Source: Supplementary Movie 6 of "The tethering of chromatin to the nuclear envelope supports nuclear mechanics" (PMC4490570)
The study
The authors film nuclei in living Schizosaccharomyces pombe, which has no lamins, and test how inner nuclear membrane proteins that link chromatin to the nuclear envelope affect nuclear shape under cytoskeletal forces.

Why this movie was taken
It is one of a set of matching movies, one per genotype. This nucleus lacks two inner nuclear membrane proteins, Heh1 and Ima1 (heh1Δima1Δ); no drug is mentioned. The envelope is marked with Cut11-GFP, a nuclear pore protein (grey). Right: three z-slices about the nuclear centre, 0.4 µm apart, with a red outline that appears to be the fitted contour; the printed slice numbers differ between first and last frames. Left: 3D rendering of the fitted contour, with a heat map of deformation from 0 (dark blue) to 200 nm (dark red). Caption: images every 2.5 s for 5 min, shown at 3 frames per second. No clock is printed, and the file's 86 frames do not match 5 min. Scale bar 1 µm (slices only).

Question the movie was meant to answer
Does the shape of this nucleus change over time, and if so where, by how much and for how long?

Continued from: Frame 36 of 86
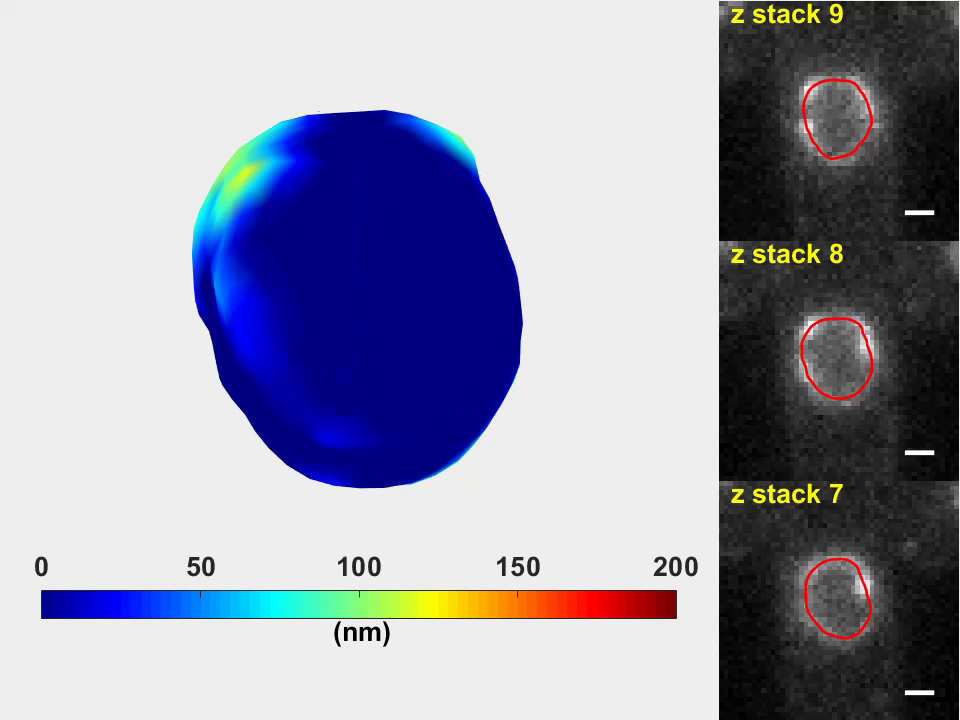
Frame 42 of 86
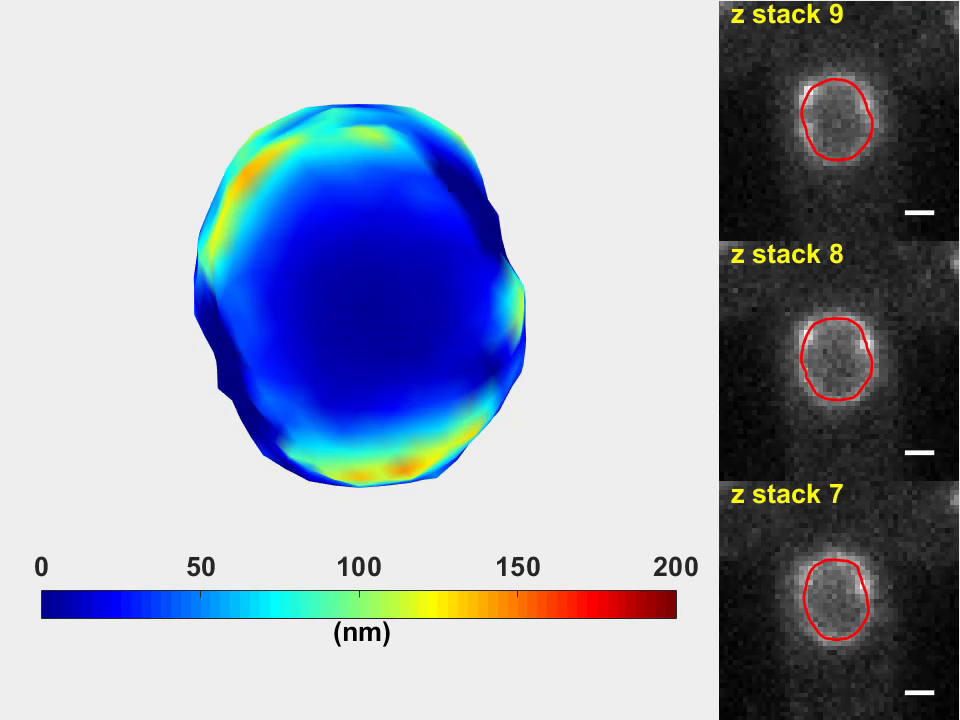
The nucleus hands its deformation from one end to the other, then stretches at both. The shoulder beside the bright Cut11-GFP flank fades to about 80 nm, then briefly spreads into a 60–90 nm band along the flank. As that band fades, the far end rises to about 140 and then 180–190 nm while the nearer tip stays near zero. The far end eases to about 110–120 nm before both ends reach roughly 140–150 nm, with a smaller bulge of about 100 nm on the opposite flank.

The shoulder falls below about 50 nm midway, ending a run of about eleven raised frames (28–38), and then rises again, so it is a long-lived, recurring site but not a permanent bulge. Alternating axial microtubule pushes could probably load each end in turn. The final pattern, with shallow dents on both flanks scoring near zero, also fits sideways squeezing that displaces contents toward the ends. The far end's four-frame rise is harder to dismiss as flicker, but the contours lengthen by less than 0.1 µm, so refitting remains possible.

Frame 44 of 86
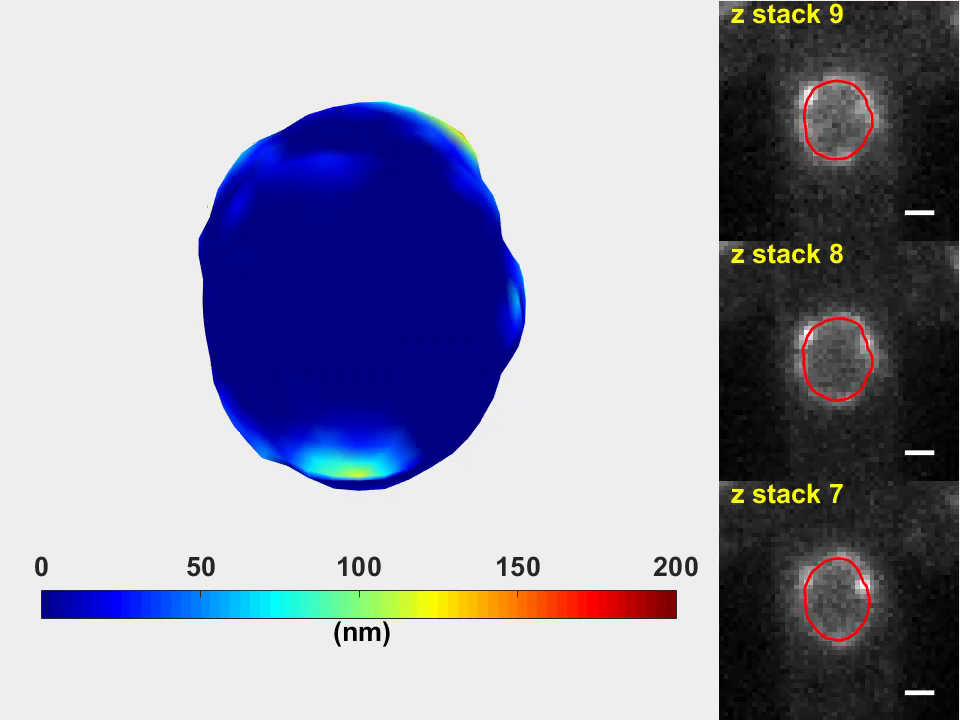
The nucleus swings its deformation to one side, then relaxes over nearly its whole surface within a frame, its fourth such drop. The shoulder beside the bright Cut11-GFP flank first falls from about 140 nm to near zero. The far shoulder climbs to about 190–200 nm, and a band of roughly 130–150 nm runs up the opposite flank. The broad face also rises, to about 30–80 nm. By the current frame, only about 110 nm remains at the far tip, 120–130 nm at the nearer end's opposite shoulder and 60 nm on the opposite flank.

A brief sideways and axial microtubule push, followed by recoil, could produce this swing, and the rapid return suggests that some restoring stiffness remains without Heh1 and Ima1. The recoil is not complete, because the far tip is raised for a sixth frame. High values on one side facing near zero on the other also fit a small shift of the whole nucleus, or of its fitted centre. In the rendering, both ends shift toward the far end by about 0.07 µm and then return, which supports that alternative.

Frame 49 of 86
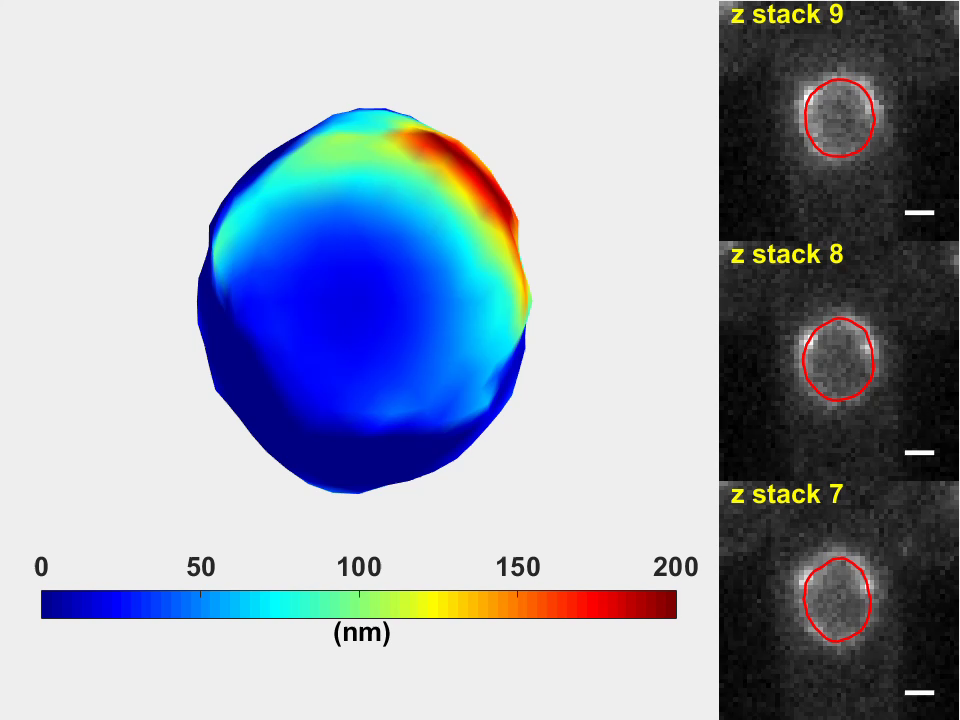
The nucleus builds up deformation at the nearer end's opposite shoulder, the one site that did not empty at the fourth relaxation. The far tip falls to near zero at once, and a 60–100 nm rise near the bright Cut11-GFP flank stays modest. The opposite shoulder dips to about 100 nm, climbs to 140 and then 150–160 nm while spreading down its flank, and jumps to about 200 nm in the current frame. The concavity between this shoulder and its flank has filled out as the far end tapers.

A sustained local push or pull could probably do this, with displaced contents bulging a poorly tethered envelope. Six raised frames, three of them climbing, make this a stronger candidate for lasting deformation than the last relaxation implied. The final jump is less secure: a smooth 50–100 nm band appears around the broad face within one frame while the fitted sections barely change, so a small shift of the nucleus or reference could contribute.

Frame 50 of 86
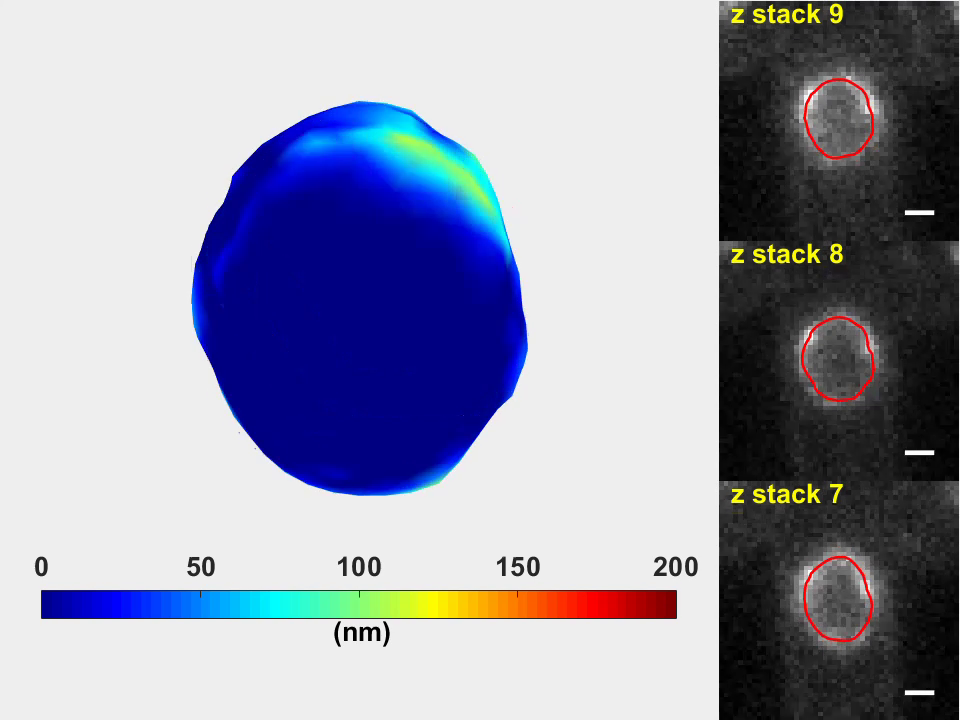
The nucleus relaxes over nearly its whole surface within one frame, a fifth such drop, so the final jump at the nearer end's opposite shoulder did not last. That shoulder falls from about 200 to 100–110 nm and draws in by somewhat less than a camera pixel, while the nearer tip extends slightly. The flank below it falls to near zero, leaving only a thin rim of roughly 80–100 nm toward the far shoulder.

Elastic recoil after a brief push or pull could probably do this, with the envelope retaining some restoring stiffness without Heh1 and Ima1. However, the smooth band around the broad face vanishes as abruptly as it appeared, strengthening the case that a small shift of the nucleus or reference inflated the last peak. A shallow notch now indents the contour beside a bright Cut11-GFP patch, so uneven pore signal may also be steering the fit. The shoulder remains the most deformed region for a seventh frame, so a modest, longer-lived bulge there is still plausible.

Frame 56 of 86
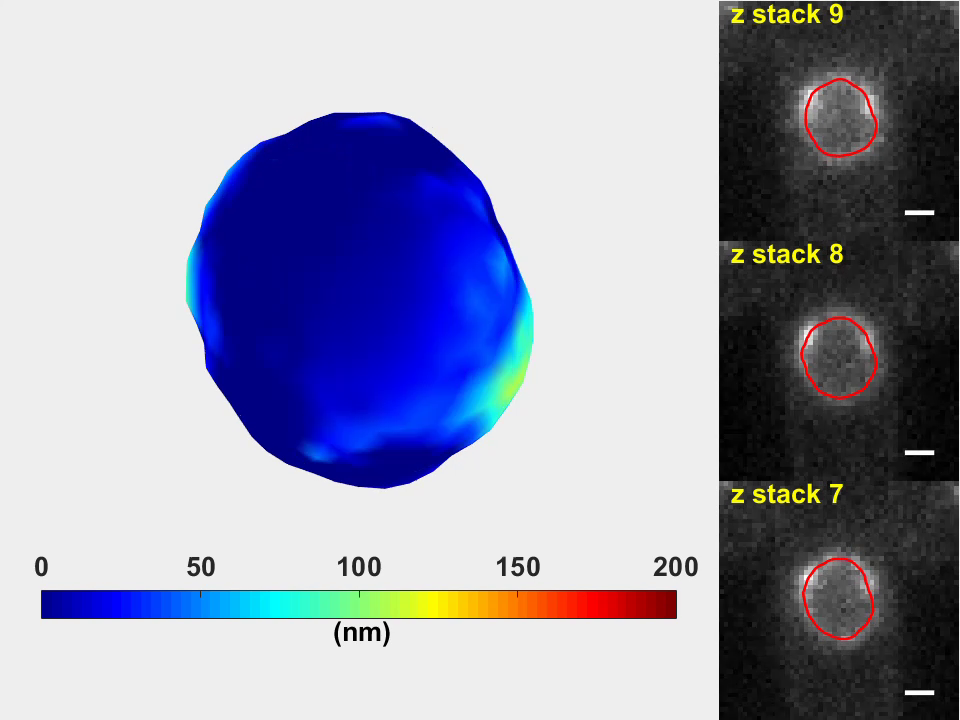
The nucleus slowly loses the bulge at the nearer end's opposite shoulder and becomes slightly shorter and wider, with its deformation moving to the flanks. That shoulder holds at about 110–120 nm for one more frame, sinks to about 55–75 nm for three frames, returns to roughly 150 nm, and only then empties, so it was raised for about twelve frames in all (44–55). The far tip shows about 120–130 nm along its edge for a single frame at the start. The far shoulder then reaches 110–120 nm, weakens to about 50–70 nm during the other shoulder's return, and recovers to about 110 nm. The bright flank fluctuates at around 50–90 nm.

Twelve frames would be about 30 s if each is one 2.5 s time point, a slow recovery that fits an envelope poorly supported by chromatin. Easing of axial microtubule loading could probably shorten the nucleus and let its contents press the flanks outward, but a shallow dent below the bright flank's bulge suggests uneven loading too. The two alternating sites could share a flank that yields in turn. However, the fitted sections change by only about 0.1 µm, so refitting or a small shift could also explain the exchange. The bulge does not grow steadily and does not become permanent.

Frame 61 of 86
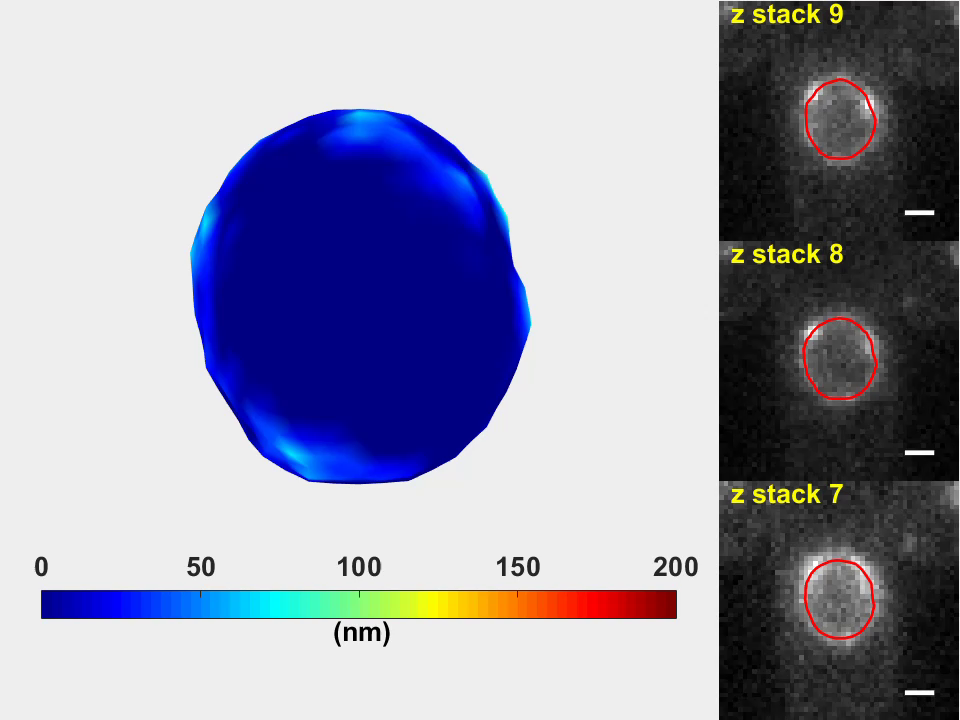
The nucleus settles toward a smoother ovoid in its gentlest relaxation so far, with the peak deformation declining over about four frames. The far shoulder first holds near 120 nm as the broad face clears. Deformation then spreads around the far end, peaking at about 110–120 nm on its other side while a dent forms just above the far shoulder. Both features weaken, and by the current frame only scattered patches of about 50–70 nm remain at the two ends and flanks, the lowest maximum in these notes.

Easing microtubule loads on an envelope with restoring stiffness would probably produce this decline, and the stepwise fall is harder to blame on a single bad fit. The far shoulder has emptied again, so even this recurring site recovers without Heh1 and Ima1. However, a shallow notch persists beside the Cut11-GFP patch, where uneven signal may steer the fit, and slice 9 loses its corner by less than a camera pixel.

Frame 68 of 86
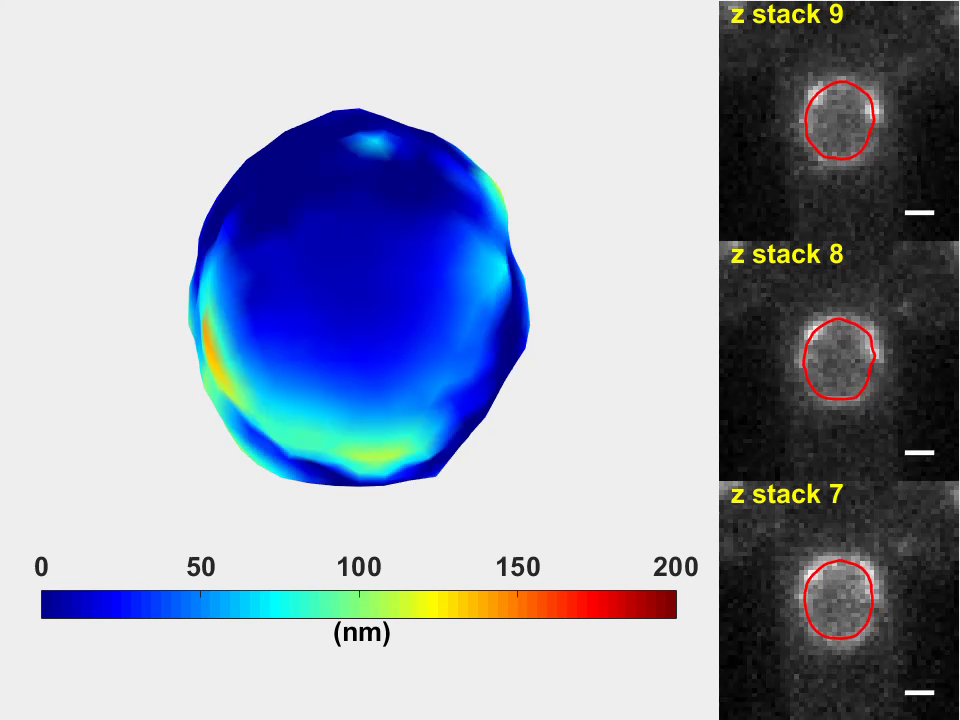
The nucleus bulges again at the nearer end's opposite shoulder, so the settling at frame 61 was another temporary low. The far end first rises to about 110–120 nm for a single frame and empties, which is no more than flicker. The opposite shoulder then reaches about 120 nm, peaks near 190 nm as the bulge spreads over the nearer tip, and recedes through about 120 to 100 nm without emptying. In the current frame the lower part of the bright flank jumps to about 150 nm, with 80–120 nm around the far end.

A local push or pull followed by partial elastic recoil could probably produce the shoulder's graded rise and fall. It has been raised for five frames and had emptied at frame 56, so it is a site that yields repeatedly and for several frames at a time. The final swing is less secure: much of it forms a smooth band across the broad face while the fitted sections barely change, so nuclear movement or poorer axial fitting could explain it.

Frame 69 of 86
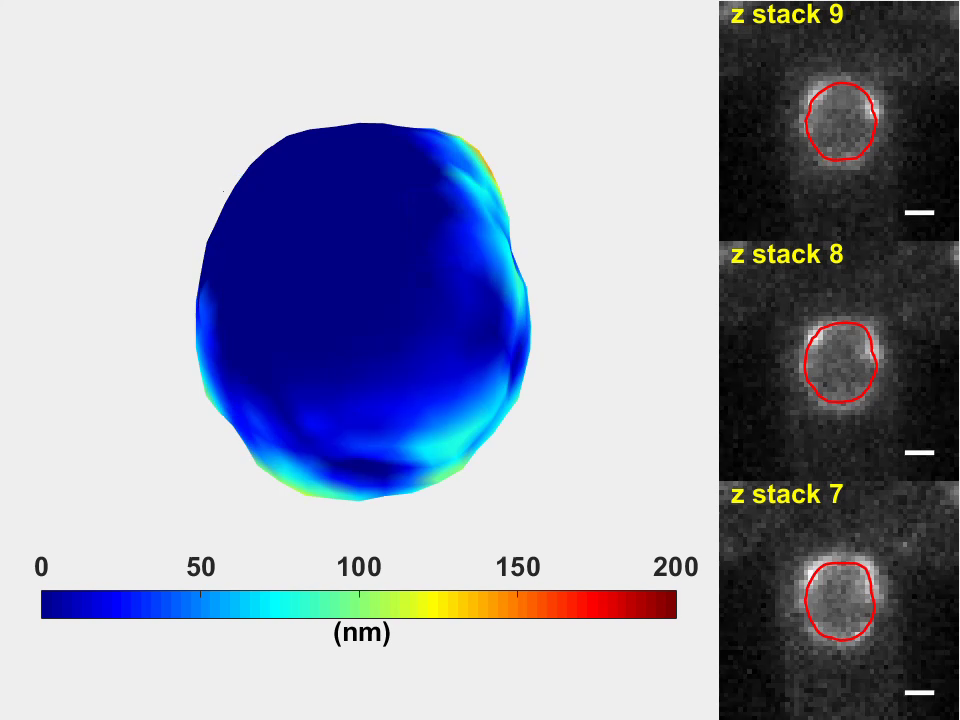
The nucleus moves its largest deformation back to the nearer end's opposite shoulder, so the lower-flank jump in the last note lasted only one frame. That flank falls from about 150 nm to roughly 40–90 nm, and the smooth band across the broad face mostly vanishes, as it did at frame 50. The opposite shoulder, still near 100 nm, rises to about 150 nm and becomes squarer as the nearer tip flattens. A weaker band of about 60–80 nm runs down its flank, and the edges of the far end stay near 80–100 nm.

Inward pressure on the nearer tip could probably displace contents toward this shoulder and bulge poorly tethered envelope there again. Yet both ends shift toward the far end by about 0.1 µm with little change in length, so nuclear movement explains part of the pattern. The shoulder's corner is better evidence of local shape change, although the notch beside the Cut11-GFP patch may exaggerate it.

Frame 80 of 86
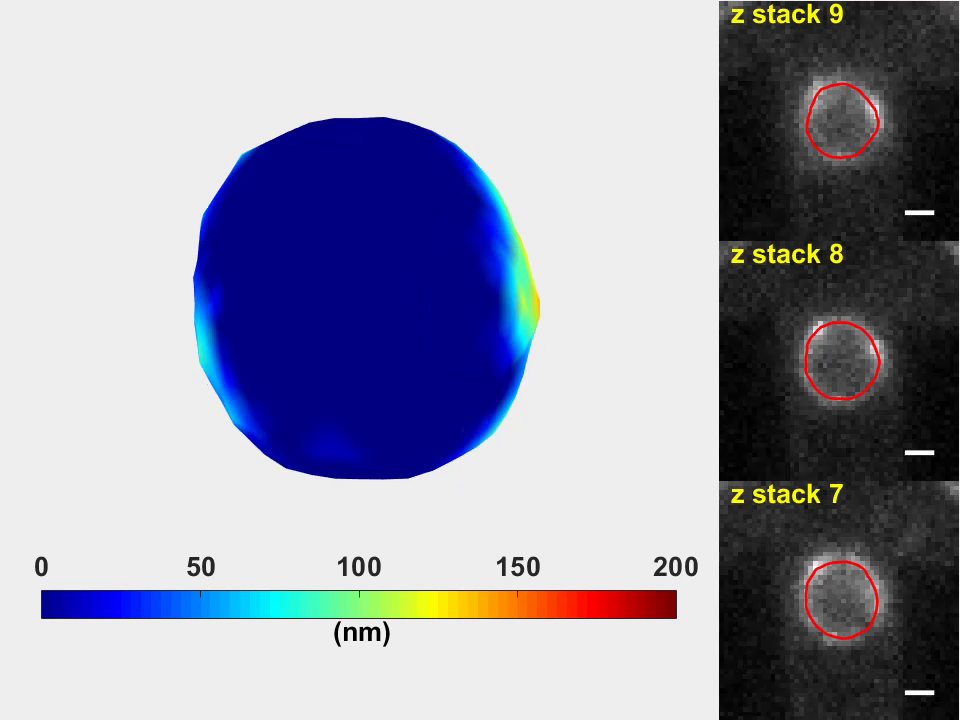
The nucleus keeps its bulge at the nearer end's opposite shoulder for a few more frames, relaxes almost completely and then deforms at its flanks instead of its ends, becoming slightly shorter and wider. That shoulder first rises again to about 190 nm, while the bright Cut11-GFP flank briefly reaches about 130–150 nm. The shoulder then recedes to about 60 nm as the far tip climbs to roughly 140–150 nm, ending a run of about nine raised frames (64–72). The peak passes to the lower bright flank for one frame, then nearly everything empties, leaving only edge patches of about 60–90 nm, similar to frame 61. Deformation then returns on the bright flank at about 100 nm, spreads along the opposite flank, eases for one frame, and now peaks there near 140 nm while both ends score near zero.

Easing axial microtubule load, or sideways pulling, could probably produce this rounding, with restoring stiffness remaining without Heh1 and Ima1. The shoulder nevertheless took about 20 s to recover, if each frame is one 2.5 s time point. The long-lived notch beside the Cut11-GFP patch fills out and becomes an outward corner, so it was not a fixed fold. However, the contour may simply have been refitted to that patch, and overall dimensions change by only about 0.1 µm.

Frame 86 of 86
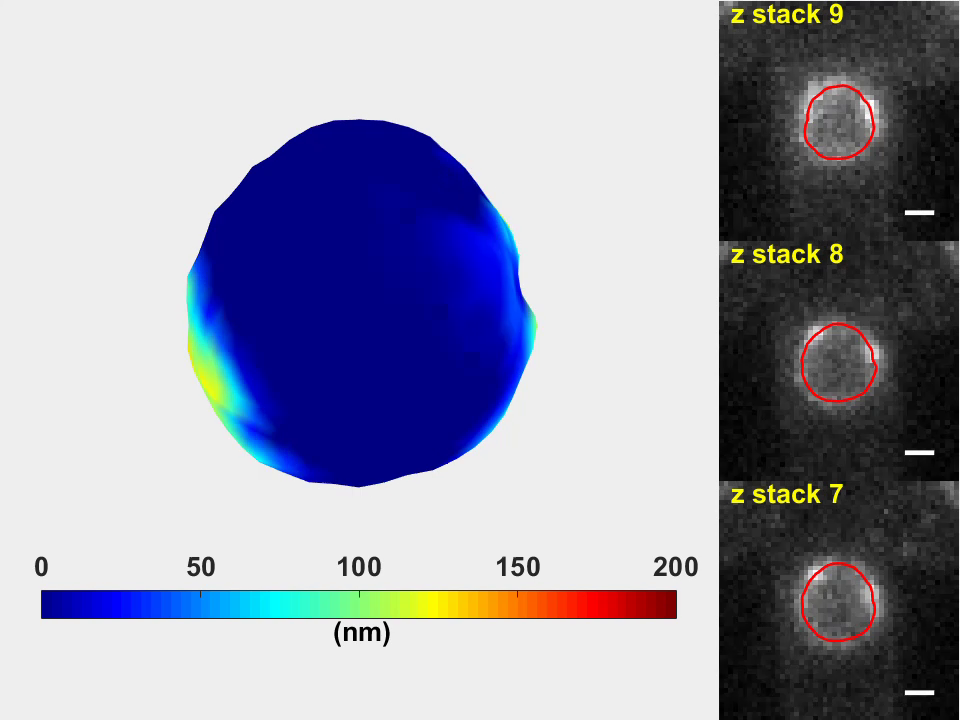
The nucleus ends the movie still fluctuating, as its main deformation crosses from the flank carrying the compact Cut11-GFP patch to the bright flank. The first flank stays raised for three frames, roughly 120–140 nm, with its peak shifting toward the far shoulder and back. That shoulder then spikes to about 170 nm and drops in one frame, while the bright flank rises to about 100 nm and reaches 120–130 nm nearer the far end, lasting four frames.

A changed microtubule push could probably cause this. All three contours step about 0.15 µm toward the bright flank midway, but the cell around the nucleus steps with them and the rendering stays centred, so that step is not nuclear movement and does not explain the swap. The notch beside the Cut11-GFP patch returns, so its disappearance in the last note was temporary.

Overall, the nucleus deforms by up to about 200 nm at its ends, shoulders and flanks. No local bulge is permanent, but several sites stayed raised for about nine to seventeen frames before relaxing, and the nucleus as a whole has become rounder. Some restoring stiffness therefore probably survives without Heh1 and Ima1, with slow recovery at some sites.

